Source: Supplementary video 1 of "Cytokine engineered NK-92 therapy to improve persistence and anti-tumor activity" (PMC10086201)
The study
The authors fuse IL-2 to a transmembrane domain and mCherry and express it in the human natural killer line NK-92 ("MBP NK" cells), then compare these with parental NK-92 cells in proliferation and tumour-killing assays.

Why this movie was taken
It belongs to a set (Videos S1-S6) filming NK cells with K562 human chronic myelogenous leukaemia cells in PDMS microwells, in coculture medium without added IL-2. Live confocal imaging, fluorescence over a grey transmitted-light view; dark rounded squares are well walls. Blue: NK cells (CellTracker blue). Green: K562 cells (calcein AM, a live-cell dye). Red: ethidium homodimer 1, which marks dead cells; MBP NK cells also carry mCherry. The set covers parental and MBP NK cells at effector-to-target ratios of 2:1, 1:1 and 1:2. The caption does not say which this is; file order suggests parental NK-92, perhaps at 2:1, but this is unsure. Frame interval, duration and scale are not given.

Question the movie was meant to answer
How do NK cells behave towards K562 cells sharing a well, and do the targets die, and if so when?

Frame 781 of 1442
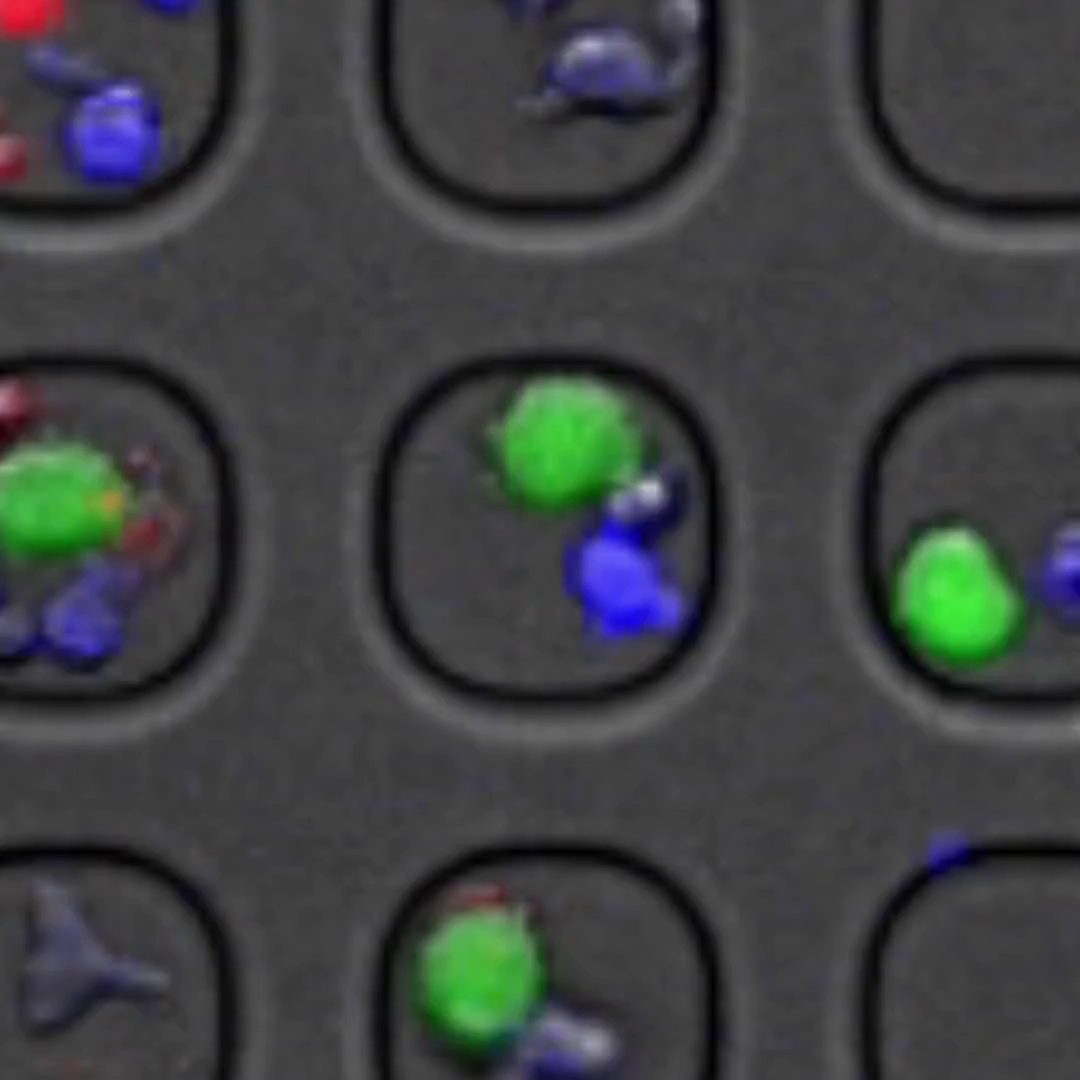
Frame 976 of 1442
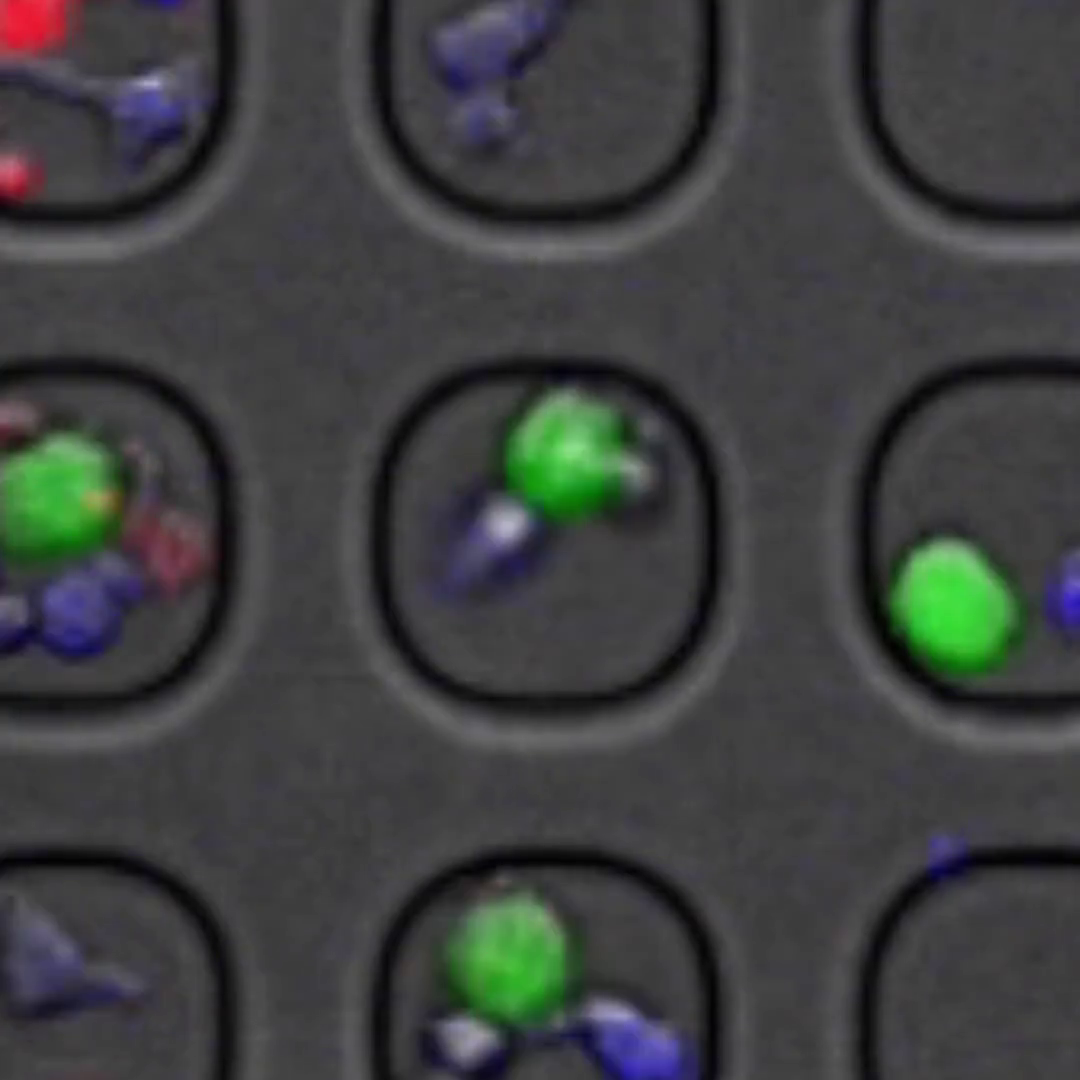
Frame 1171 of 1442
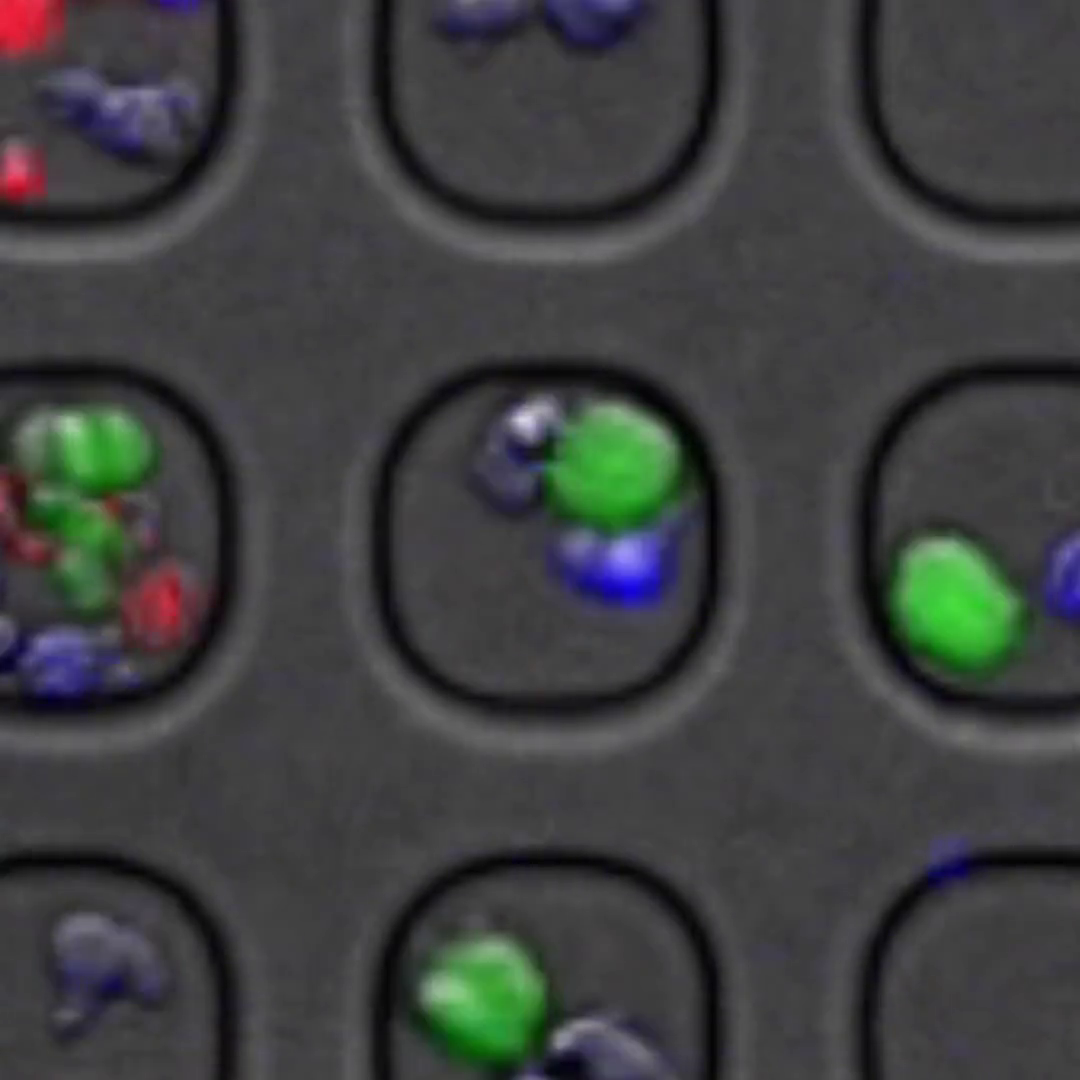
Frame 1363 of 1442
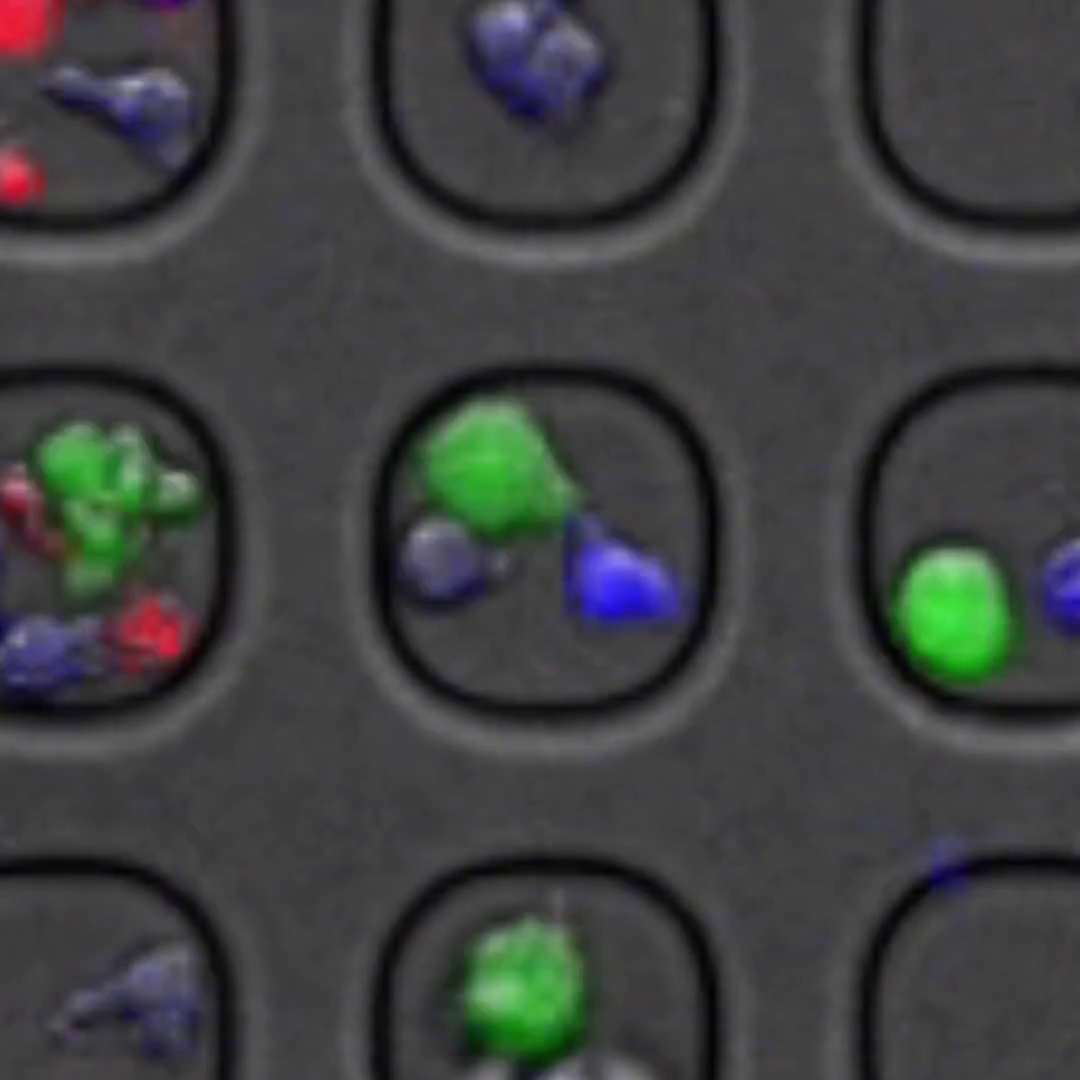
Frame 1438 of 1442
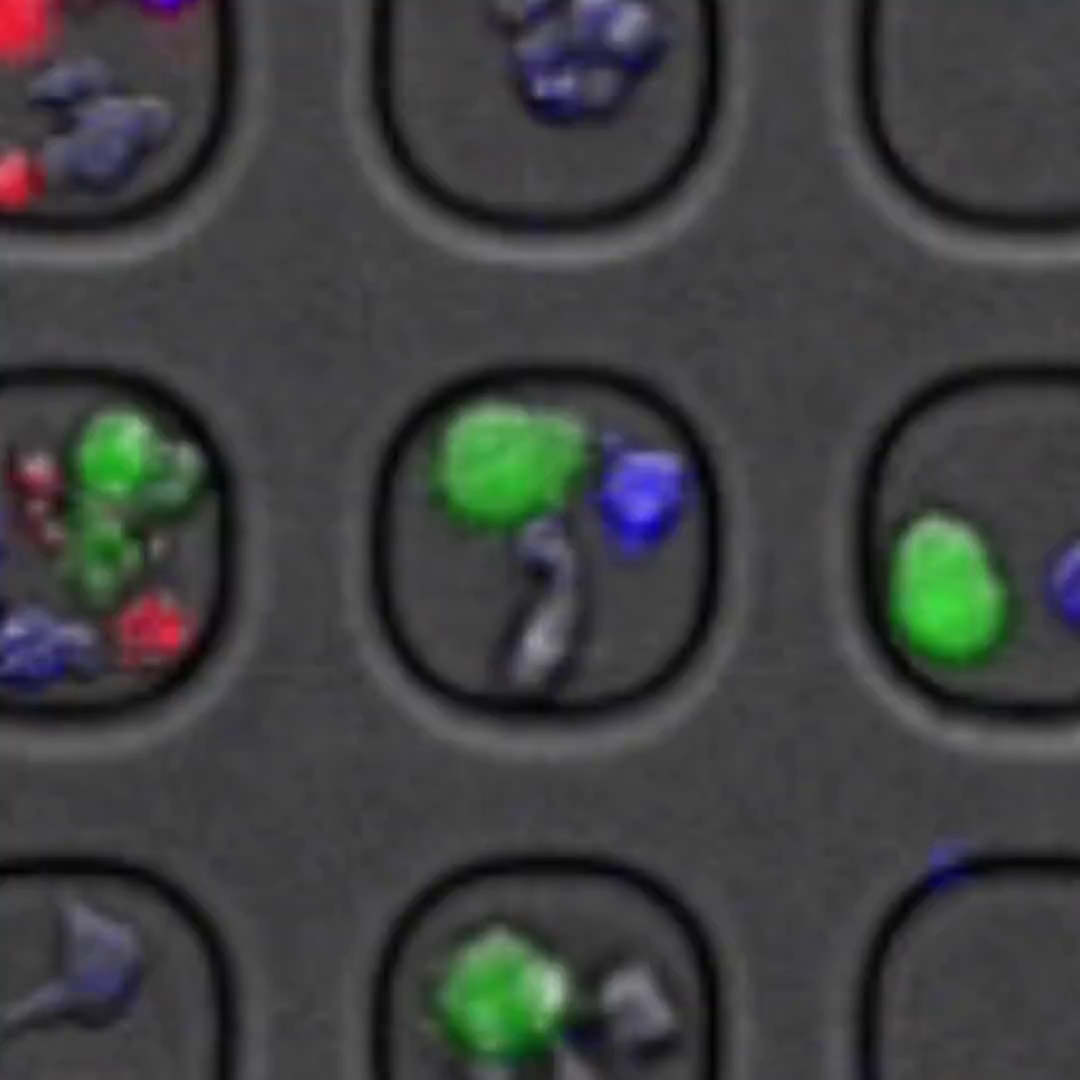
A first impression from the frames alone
The K562 cell's pointed tip forms at a former NK contact and keeps facing that NK cell, even across a gap. Seen: the NK cell cups the target's underside at 1171-1191. By 1232 the two have moved apart and the target is pear-shaped, its tip meeting the NK prong. At 1314 the NK cell is round with a visible gap, yet a blunter corner still faces it. The link returns by 1355-1396, and by 1438 the shoulder has swung round after the NK cell. Calcein is retained throughout. Inference: the contact patch may stay attached by a membrane strand too thin to see and transmit NK pulling without lytic commitment. In other work, force across a killer-cell synapse promotes perforin activity, so visible pulling without death would be notable. The K562 cell forming its own uropod is the main alternative.

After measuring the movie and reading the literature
Leukaemia cell's narrow end faces one NK cell
In one cell pair, a live leukaemia cell stayed pear-shaped for about half an hour with its narrow end towards a killer cell that had backed away; the two may still be stuck together, but no thread or pulling force can be seen, and other leukaemia cells make points facing away from killer cells.

The tests that would show pulling are missing. No strand is resolved, no force or recoil is measured, no K562-only well is in view, and the test of whether the tip follows the NK cell came out weak. What remains is a shape and its facing in one cell pair.

What is seen. The movie is 60 images, each held for about 24 frames. Matching Fig. 5A to companion videos suggests about 3 minutes per image (inferred). The NK cell that keeps its dye sits under the K562 cell at 1171-1191. The next image is out of focus, so the onset is not seen. From 1219 the target is pear-shaped, narrow end on the side that had been cupped. In 10 of 10 remaining images of this 1 cell the farthest point of the outline lies within 40 degrees of the NK direction, against 14% of 43 earlier images; prominence rises from 1.35 to 1.52. The early cell is nearly round and the images are not independent, so the p values flatter the contrast. The pear also shows in transmitted light, and calcein stays.

What speaks against the first reader. Tip and NK angles correlate over all ten images (r 0.66, p 0.04) but not over 51-59 (p 0.14) or 51-58 (p 0.42), where a fixed tip would do as well; higher thresholds lose the tip in one to three images. The gap is one distinct image. Its mid-gap grey lies inside the K562 halo range but below the NK one, where halos overlap, so a strand is open. A bead or prong is visible at 1267 and 1438.

Does it repeat? In 0 of 2 other parental-type movies. Instead, a K562 cell in Video 2 makes an equally sharp tip 93 degrees from its NK cell, and one in Video 3 points at the wall, by eye. Videos 4-6 are no control: targets mostly die.

Explanation. Residual adhesion, about 50%: the NK cell backs off while a small contact holds. A K562-made protrusion that the NK cell meets or holds, about 35%. The side of first appearance favours adhesion; points elsewhere favour the rival. Cause and force are untested.

Literature. The source reports lysis time and percentage. The nearest opened paper, PMC3945532, already names an 'attachment' phase and mentions dragging of targets; NK-target nanotubes are established (PMC3480409). New here is only a measured tip facing in one live target. Membrane dye and K562-only wells would decide.

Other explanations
1) The K562 cell makes its own protrusion or uropod, and the NK cell meets or holds it, about 35%. For: Video 2 image 13, a calcein-positive K562 tip of ratio 1.68 pointing 93 deg from its NK cell; Video 3 images about 46-59, a post-blebbing K562 cell with a point towards the wall (by eye; the automated score misses this point); the main movie's right-hand K562 cell is angular at the start (by eye). Against: 10/10 facing in this cell and first sight on the cupped side. No clean K562-only well was in view, so the first reader's refuter is met only in part. 2) A long thin membrane nanotube across the gap, about 10%: such tubes are known (PMC3480409) but none is resolved here. 3) Projection, low colour resolution or segmentation artefact, about 5%: the shape also shows in transmitted light, but chroma blur widens the measured gap and clips the tip. 4) Early blebbing or death of the target: disfavoured by retained calcein and no red rise, but the movie ends soon after.

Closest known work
Nearest opened: PMC3945532 (passages). NK cells in microwells; 'attachment' is when the NK cell stays attached while visibly seeking to migrate away (means 110 min activated, 14 min resting); NK cells occasionally dragged targets after conjugation (data not shown). Same: NK cell that backs off without parting, in microwells. Differs: primary NK cells, no target tip described in the passages read. Left as new: only a description of tip shape and facing in 1 K562 cell with NK-92. PMC3480409 (opened at passages): NK-target membrane nanotubes, CD2 dependence; citing Chauveau 2010, tubes help retrieve targets for killing. Differs: tubes imaged directly and tied to killing. Chauveau 2010, PMC2851811: could not be opened, known only through PMC3480409. PMC2980494: opened, searched words not found. Search openings only: PMC9184626 (integrin mechanotransduction guides lytic secretion) and PMC10869718 (force aids perforin pores).

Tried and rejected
Strand tests in the gap were inconclusive: local texture against a ring reached the 90th percentile in 1 of 10 images, and mid-gap grey is confounded by overlapping halos; no positive control with a known strand was run. Higher green thresholds clip the dim tip. A first automated tip score in Videos 2 and 3 failed where dyes overlap or two K562 masks merge; the redo misses Video 3's small point and is distorted by NK overlap in several Video 2 images, so Video 3 is judged by eye and Video 2 rests on one clean image. Facing relative to the second, dim NK cell, which also touches the target, was not measured. Lead-lag was not attempted on ten samples. Repeated held frames were found and removed from the sample count.

